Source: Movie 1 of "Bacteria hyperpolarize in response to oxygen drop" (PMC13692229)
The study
The authors image bacteria on agarose pads in a gas-controlled chamber, change the oxygen supplied, and follow membrane potential with fluorescent dyes.

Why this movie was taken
It is part of the basic description of how Bacillus subtilis responds to an oxygen shift. Microcolonies (apparently wild type, NCIB3610 background) grow as a monolayer between an MSgg agarose pad and glass at 30°C. Cyan is thioflavin T (ThT, 10 µM), a dye that moves into or out of cells according to membrane potential; brighter means a more negative inside (hyperpolarized), dimmer means depolarized. Single panel, 40X objective. The gas is air (about 21% oxygen) from 0 to 2 h, 1% oxygen from 2 to 4 h, then air again. Cells had already spent 4 h in air before 0:00. The clock is in hours:minutes, 0:00 to 6:00, in 13 frames (about 30 min apart if evenly spaced). Scale bar 10 µm.

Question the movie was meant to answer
Does the ThT signal of the cells change when the oxygen supply is changed, and if so, in which direction and when?

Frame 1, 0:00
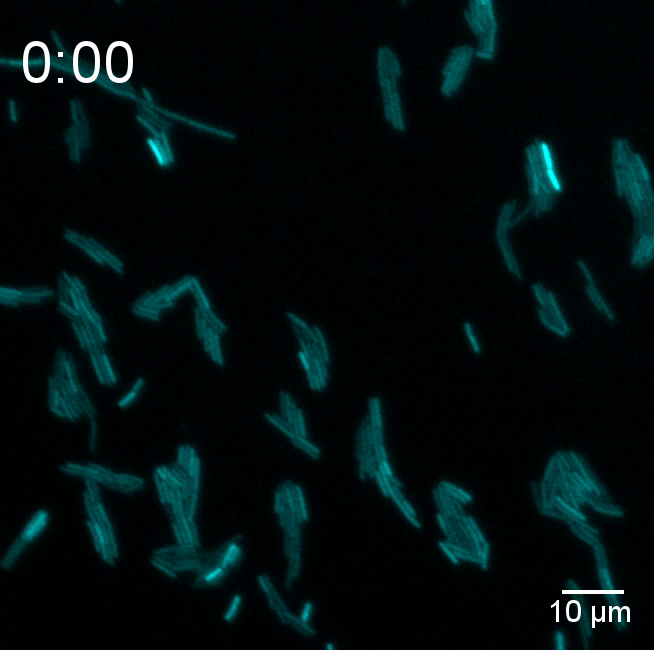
These *Bacillus subtilis* cells live mainly by respiration: the electron transport chain passes electrons to oxygen through terminal oxidases and exports protons, which makes the cytoplasm electrically negative. That voltage, together with the pH gradient, drives ATP synthesis and transport, while ion channels, especially for potassium, also shape it. ThT is a cation, so it accumulates more in cells with a more negative interior. A drop to 1% oxygen could slow proton export and depolarize the cells, but high-affinity oxidases, ATP synthase running in reverse or altered ion flux could hold the potential or even raise it, so the direction is not obvious beforehand.

After 4 h in air, the cells have divided into small, flat microcolonies of aligned rods, with a few long chains or filaments whose sisters probably have not separated. Most hold a similar, modest ThT level, the aerobic baseline for judging the shift. A few cells are much brighter, including an end-to-end pair lying beside dim neighbours in the same microcolony. Since these neighbours share nearly the same oxygen, the difference probably lies in the cells themselves: stronger polarization, or extra dye binding in damaged or otherwise altered cells. One frame cannot separate these, nor give an absolute voltage.

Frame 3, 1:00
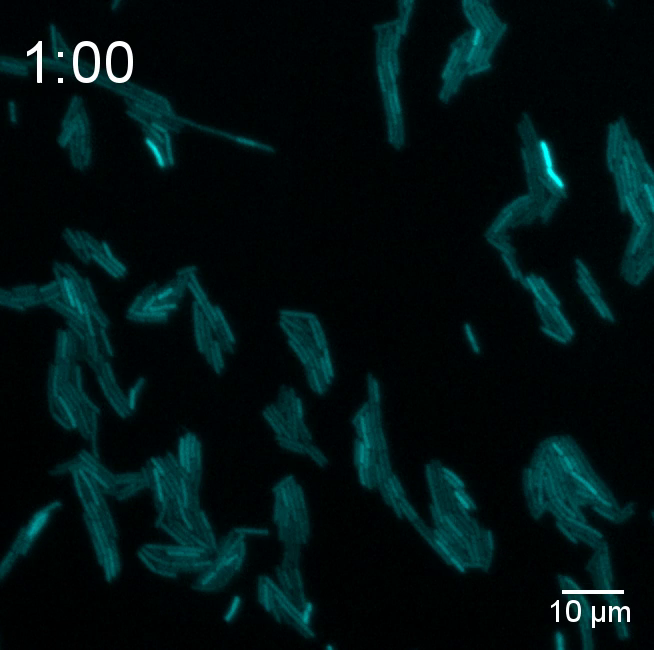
In constant air, the microcolonies keep growing and their membrane potential shows no abrupt shift. Rods lengthen and add cells along their long axes, so neighbouring colonies begin to touch and colony area rises by about half, while typical ThT slips only about a tenth. Growth alone would dilute the dye by about a third, so the cells are probably taking up ThT as they enlarge, which supports reading it as a running, if imperfect, measure of voltage.

The very bright end-to-end pair stays bright and barely lengthens while the colony around it expands, favouring a stalled or altered physiology over ordinary variation in respiration; ThT alone cannot tell strong polarization from extra binding. Another bright group, low in the field, is brightest at 0:30, then falls toward baseline by 1:00 as its colony spreads. Phase contrast of the same field shows no stacked cells there, so those rods probably lost dye by depolarizing or by a change in binding or tilt. Such single-cell changes occur without any oxygen shift, so a response to 1% oxygen should appear across the population.

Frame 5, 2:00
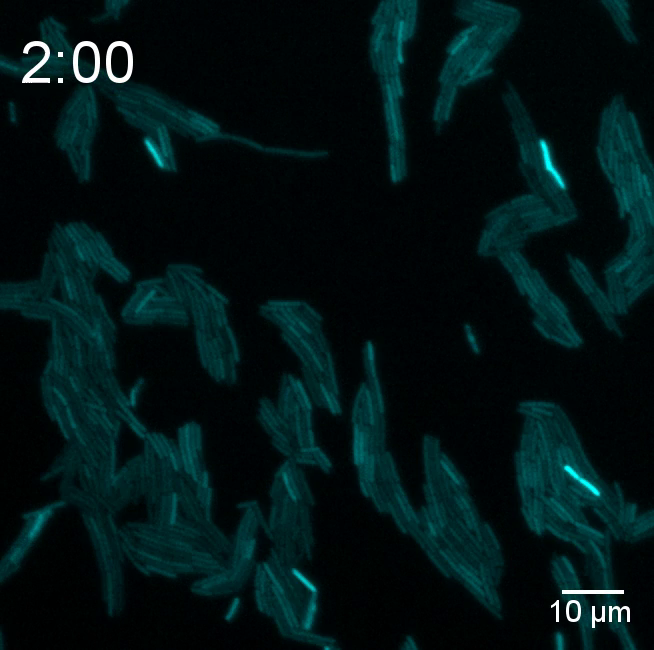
The microcolonies are still growing in air, and their aerobic ThT baseline is drifting slightly down. Rods keep adding length and number, fusing neighbouring colonies into broad sheets with half again the area of 1:00, while typical ThT falls by about a fifth. The dimming is already present at 1:30, so the oxygen switch at 2:00 cannot have caused it. Mild depolarization, dye dilution by growth or bleaching could explain it; the fall is smaller than dilution alone would give, so some uptake probably continues. An isolated cell that barely grows also fades, but phase contrast of the same field shows it turning steadily paler, so it is probably leaking or dying and says little about dilution in healthy cells.

Single cells also move the other way: in the large colony at lower right, one cell brightens through 1:30 to become very bright by 2:00, and another lights up in a colony near the bottom. Their neighbours stay dim, so each probably changed its own polarization or dye binding. The original bright pair still hardly elongates, and its outermost rod is losing phase contrast, which points to damage. A low-oxygen response must stand out from this slow decline and sporadic brightening.

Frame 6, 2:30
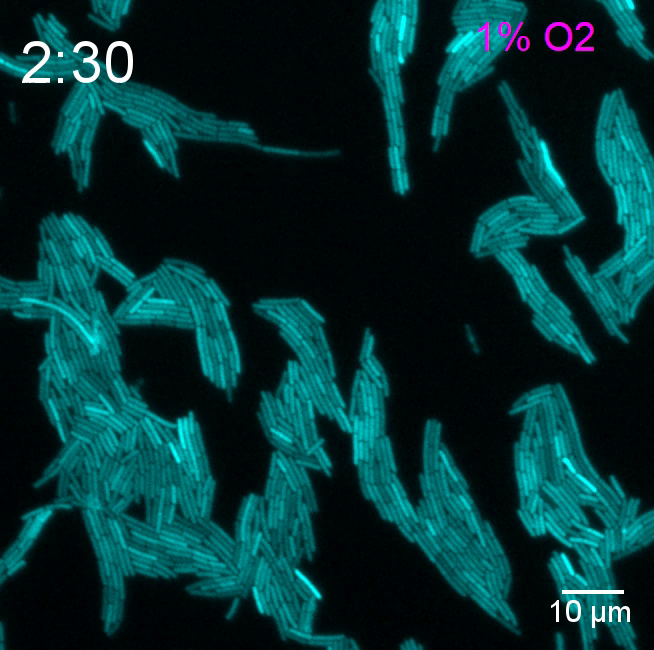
Within 30 minutes of the switch to 1% oxygen, the growing population hyperpolarizes, the opposite of what a simple loss of respiratory proton export would give. Typical ThT rises about two and a half fold, in nearly every microcolony and at edges and interiors alike, reversing the slow aerobic decline. Rods now fill with dye, making the dark gaps between sisters clearer; sharper focus may contribute to that detail. Probable causes are potassium efflux or a trade of pH gradient for voltage, with high-affinity oxidases sustaining proton export, but altered dye binding or export remains possible.

Not every cell joins in. A few isolated, barely growing rods stay dim or fade, so brighter imaging alone cannot explain the rise. Phase contrast of the same field shows most of these as pale, probably dead or leaky cells, though one near the bottom is still dark and intact and does not rise either; the response therefore seems to need an intact, perhaps growing, cell. The brightest single cells of the aerobic period stay near the top of the display range, so their own change cannot be read, but they stand out less as neighbours brighten. Colonies gain nearly a fifth in area, so hyperpolarization has not yet stopped growth.

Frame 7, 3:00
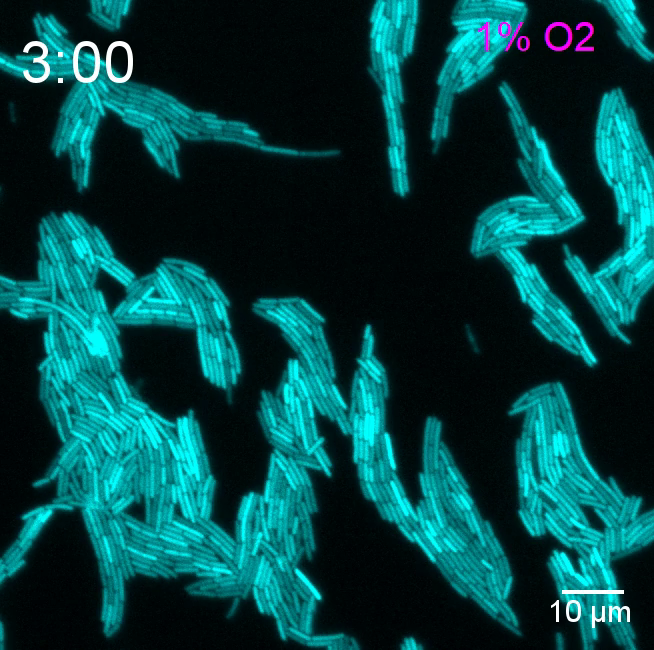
The growing population hyperpolarizes further in its second half hour at 1% oxygen, so the response is sustained rather than a brief spike. ThT rises by about another third, but unevenly: groups of adjacent rods become very bright beside moderate neighbours, so cells probably differ in ion flux or metabolic state. The slow-equilibrating dye could also still be catching up with an earlier voltage change. The most intense patch, where a bent chain meets a colony, coincides with stacked cells in phase contrast of the same field, so double thickness probably explains its extra signal.

Growth has stopped: colony tips and outlines no longer advance, unlike in the first half hour. One possible link is that arrested cells use less ATP, so fewer protons return through ATP synthase and the voltage climbs; less dilution of dye may add a little. The isolated rods remain dim, but most look dead or leaky in phase contrast, so they do not show whether arrest alone can load a living cell with ThT. The original bright pair and the sporadic bright rods of the lower-right colony no longer stand out so sharply, because their neighbours have brightened while they have not clearly risen.

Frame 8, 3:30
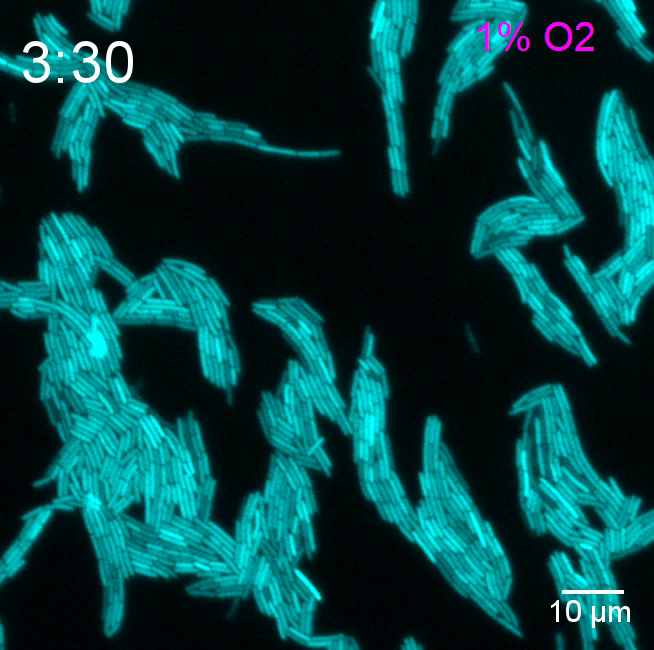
The population stays hyperpolarized at 1% oxygen, but its overall rise has levelled off and individual cells are redistributing. Several groups that were brightest at 3:00 lose much of their ThT: the rods along the right flank of the large lower-left colony drop below many of their neighbours, and the bright cluster in the lower-right colony fades. Phase contrast of the same field shows the flank rods still dark and whole, so they dim without lysing. Meanwhile rods just inside that same flank stay bright or brighten, as does the knot where chains meet below.

Dye can therefore leave cells within half an hour, so the brightest cells were probably passing through a transient peak, and slow dye equilibration alone cannot explain the unevenness. Adjacent rods often change together, perhaps because sisters share ion-channel or metabolic state; local signalling is also possible. Opposite changes side by side argue against a simple oxygen gradient.

Colony outlines hardly move, so growth remains arrested, and the pale, probably dead isolated cells stay dim. The most intense patch persists over its stacked cells.

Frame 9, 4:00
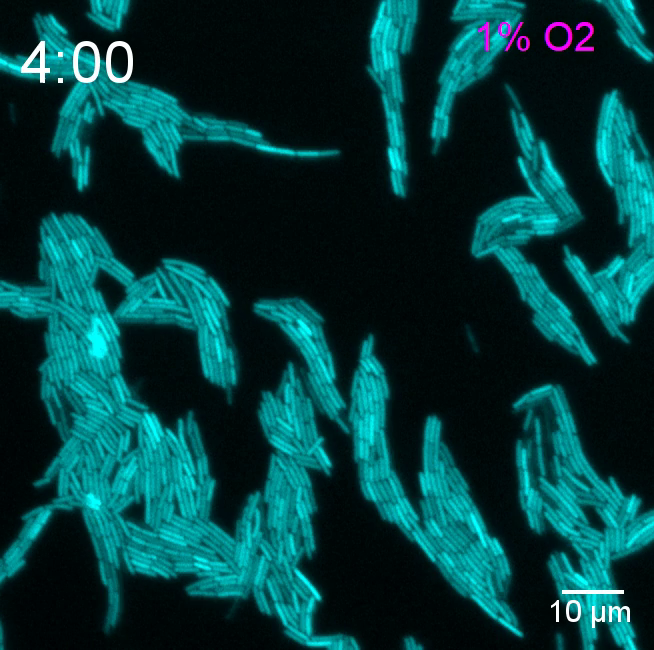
At the end of two hours in 1% oxygen, the surviving population remains hyperpolarized and arrested: most rods keep ThT at about three times their late aerobic level, while colony tips do not advance. This looks like a held state, slightly past its peak, rather than a transient that cells correct on their own.

A minority of cells now lyse. In the lower-right colony, rods just inside the left flank lose most of their ThT, widening a dark strip beside a flank chain that stays bright. Similar gaps appear in the left lobe of the upper-left colony and along the chain hanging below the large lower-left one. Phase contrast of the same field shows pale ghosts or bare pad where these rods lay, about 3% of the cell area in this half hour against less than 1% in the one before. These cells had been as hyperpolarized as the rest at 3:00, so they had answered the oxygen drop before dying. In *B. subtilis*, collapse of proton motive force is known to release autolysins (PMC4729933), so a late failure to stay energized could be the trigger, but nothing here reports it. Elsewhere, moderate brightening and dimming continues between neighbours.

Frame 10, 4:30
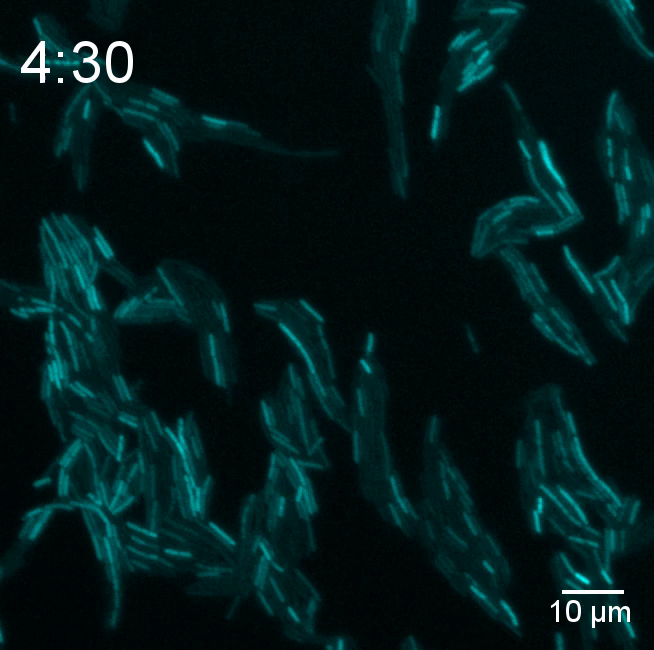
Within 30 minutes of air returning, the population depolarizes. Typical ThT falls about fourfold, to slightly below its level at 2:00, so the hyperpolarized state apparently depends on oxygen staying low. An isolated rod, pale in phase contrast and probably dead, stays about as dim as before, which argues against a simple drop in illumination. Renewed proton return through ATP synthase, potassium uptake or a shift back toward pH gradient could lower the voltage; active dye export is also possible.

Recovery is uneven: scattered rods, often end-to-end cells that are probably sisters, retain clear ThT beside almost dark neighbours. These are not simply the cells that held most dye at 4:00, since several of the brightest groups have gone dark. That includes the intense patch in the large lower-left colony, although its cells are still stacked, so they too released their dye.

Most dark rods are still present in phase contrast of the same field, so the fall is mainly dye loss from intact cells. A few more do lyse, leaving further gaps in the lower-right colony and the one at the right edge, about 3% of cell area. Outlines do not extend: growth has not visibly resumed.

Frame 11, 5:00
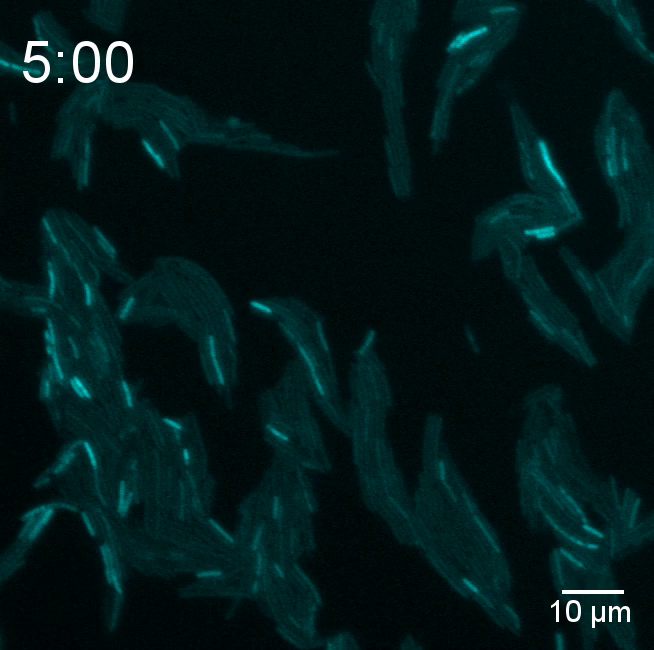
The lagging rods depolarize during the second half hour back in air, while the population as a whole changes little because most of its fall came in the first. Many rods still holding intermediate ThT at 4:30 lose it, leaving most colonies evenly dim, about a third below their level at 2:00. The isolated, probably dead cell hardly changes, so illumination is again an unlikely cause. The staggered loss suggests that cells share one return path but start or run it at different times, probably as respiration, ion flux and ATP synthesis readjust.

A minority lags further. Some rods stay bright, while a few side-by-side or end-to-end cells, such as the pair at the bend of the right-hand colony, brighten again. They may be in an altered, cell-specific state, or simply late in recovering.

Faint, aligned rods fill most colony interiors, and phase contrast of the same field shows them intact, so depolarization was reversible for most; the gaps in the lower-right colony are real losses. Colonies expand by about 7% and their rods begin to rearrange, so growth is resuming.

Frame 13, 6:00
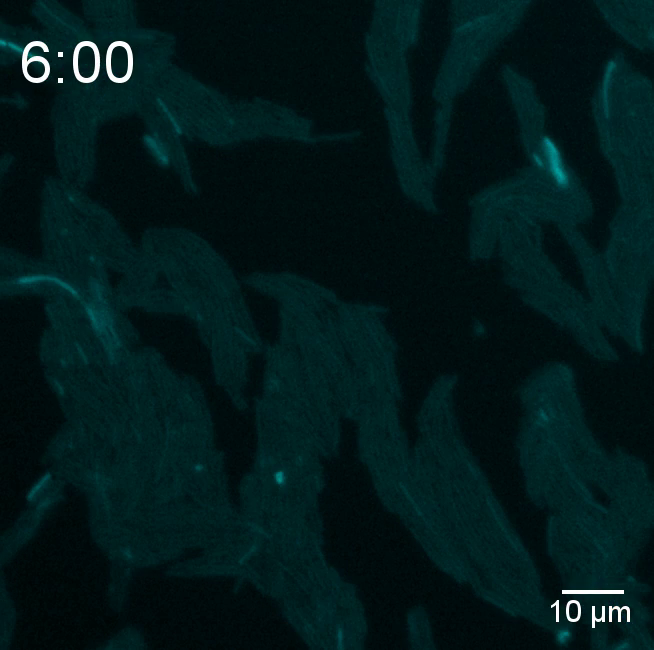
The last lagging cells depolarize and the population resumes growth. Most rods still bright at 5:00 lose their ThT by 5:30, leaving nearly uniform sheets by 6:00 at about half the ThT of 2:00; colonies widen and fuse, gaining about an eighth in area in each half hour and closing most gaps left by lost cells. Most of the fall in ThT preceded this expansion, so dilution by growth cannot be its main cause, though dilution and bleaching may explain why ThT ends below the earlier aerobic level. Restored respiration probably supports ATP-driven growth, with proton re-entry and ion flux holding the voltage lower, though ThT cannot show which flux dominates.

The side-by-side pair at the right-hand colony's bend goes dim by 5:30; those cells were probably late in recovering rather than permanently altered.

A few exceptions remain. A bright rod in the lower-central colony shrinks from about 3.5 to 2 µm by 6:00; phase contrast of the same field shows only a small smudge there, perhaps a collapsing, dying cell. On the left, a curved chain brightens, especially where it runs into a growing pile of stacked cells, so overlap as growth buckles the monolayer explains at least part of it.

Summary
*Bacillus subtilis* sets its membrane voltage by balancing respiratory proton export against proton return through ATP synthase and ion fluxes, notably potassium. ThT, a cation, accumulates in cells with a more negative interior. In air (0:00–2:00), microcolonies grow and fuse, roughly doubling, while typical ThT drifts down by about 30%. By 2:30, within half an hour at 1% oxygen, growing colonies hold about 2.5 times more dye signal. They reach about 3.5 times by 3:00, then hold a high, uneven plateau through 4:00. Growth continues to 2:30 but has stopped by 3:00. From about 3:30, some rods that had hyperpolarized go dark and vanish; phase contrast of the same field (another movie of the paper) shows this is lysis, taking about 3% of cell area per half hour and continuing just after air returns. By 4:30, typical ThT is slightly below its 2:00 level while scattered cells lag; most laggards follow by 5:30. Growth resumes between 4:30 and 5:00, and by 6:00 the sheets are wider and about half as bright as at 2:00, so dilution and bleaching may contribute late but cannot explain the first fall. Altered ion flux, or less proton return as growth and ATP use slow, probably raises the voltage; neither was measured.

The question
Yes. ThT rises when oxygen drops and falls when air returns. The rise is first visible at 2:30, against the slow decline already present by 2:00; it is stronger at 3:00 and sustained at 3:30 and 4:00. The fall is already complete for the typical cell at 4:30, and for most laggards by 5:30. The movie answers clearly for direction and reversibility in most growing cells, with timing known only to about 30 minutes. It supports hyperpolarization at 1% oxygen and depolarization in air only partly, because dye binding or export could also change. A probably dead, isolated rod fades smoothly through both switches, so illumination did not jump. The movie shows one field, without a constant-air control or voltage calibration, and the brightest cells are clipped.

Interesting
1. Some rods lyse late in low oxygen, most clearly in the lower-right colony, after hyperpolarizing as much as the survivors, and more are lost just after air returns. They may fail to stay energized and release autolysins, or starve of ATP. Sure of the lysis, unsure of the cause; test with propidium iodide, an autolysin mutant, and finer timing to see whether dye or phase density is lost first.

2. The barely growing bright pair in the upper-right colony keeps high ThT through both oxygen switches, declining only slowly, and its outer rod turns pale in phase contrast. Its signal, and perhaps that of a similar, phase-dark cell in the upper-left colony, may report dye binding rather than voltage. Moderately sure, since the pair is clipped until 3:00; test with an uncoupler, a viability stain and a second voltage dye.

3. At 4:30, cells lose ThT at different times, and end-to-end neighbours often lag together; how much dye a cell held at 4:00 predicts little. Sisters may inherit ion-channel or metabolic state, or share surroundings. Fairly sure of the unevenness, less of kinship; test by tracking lineages at one-minute intervals, comparing sisters with equally close non-sisters and potassium-channel mutants.

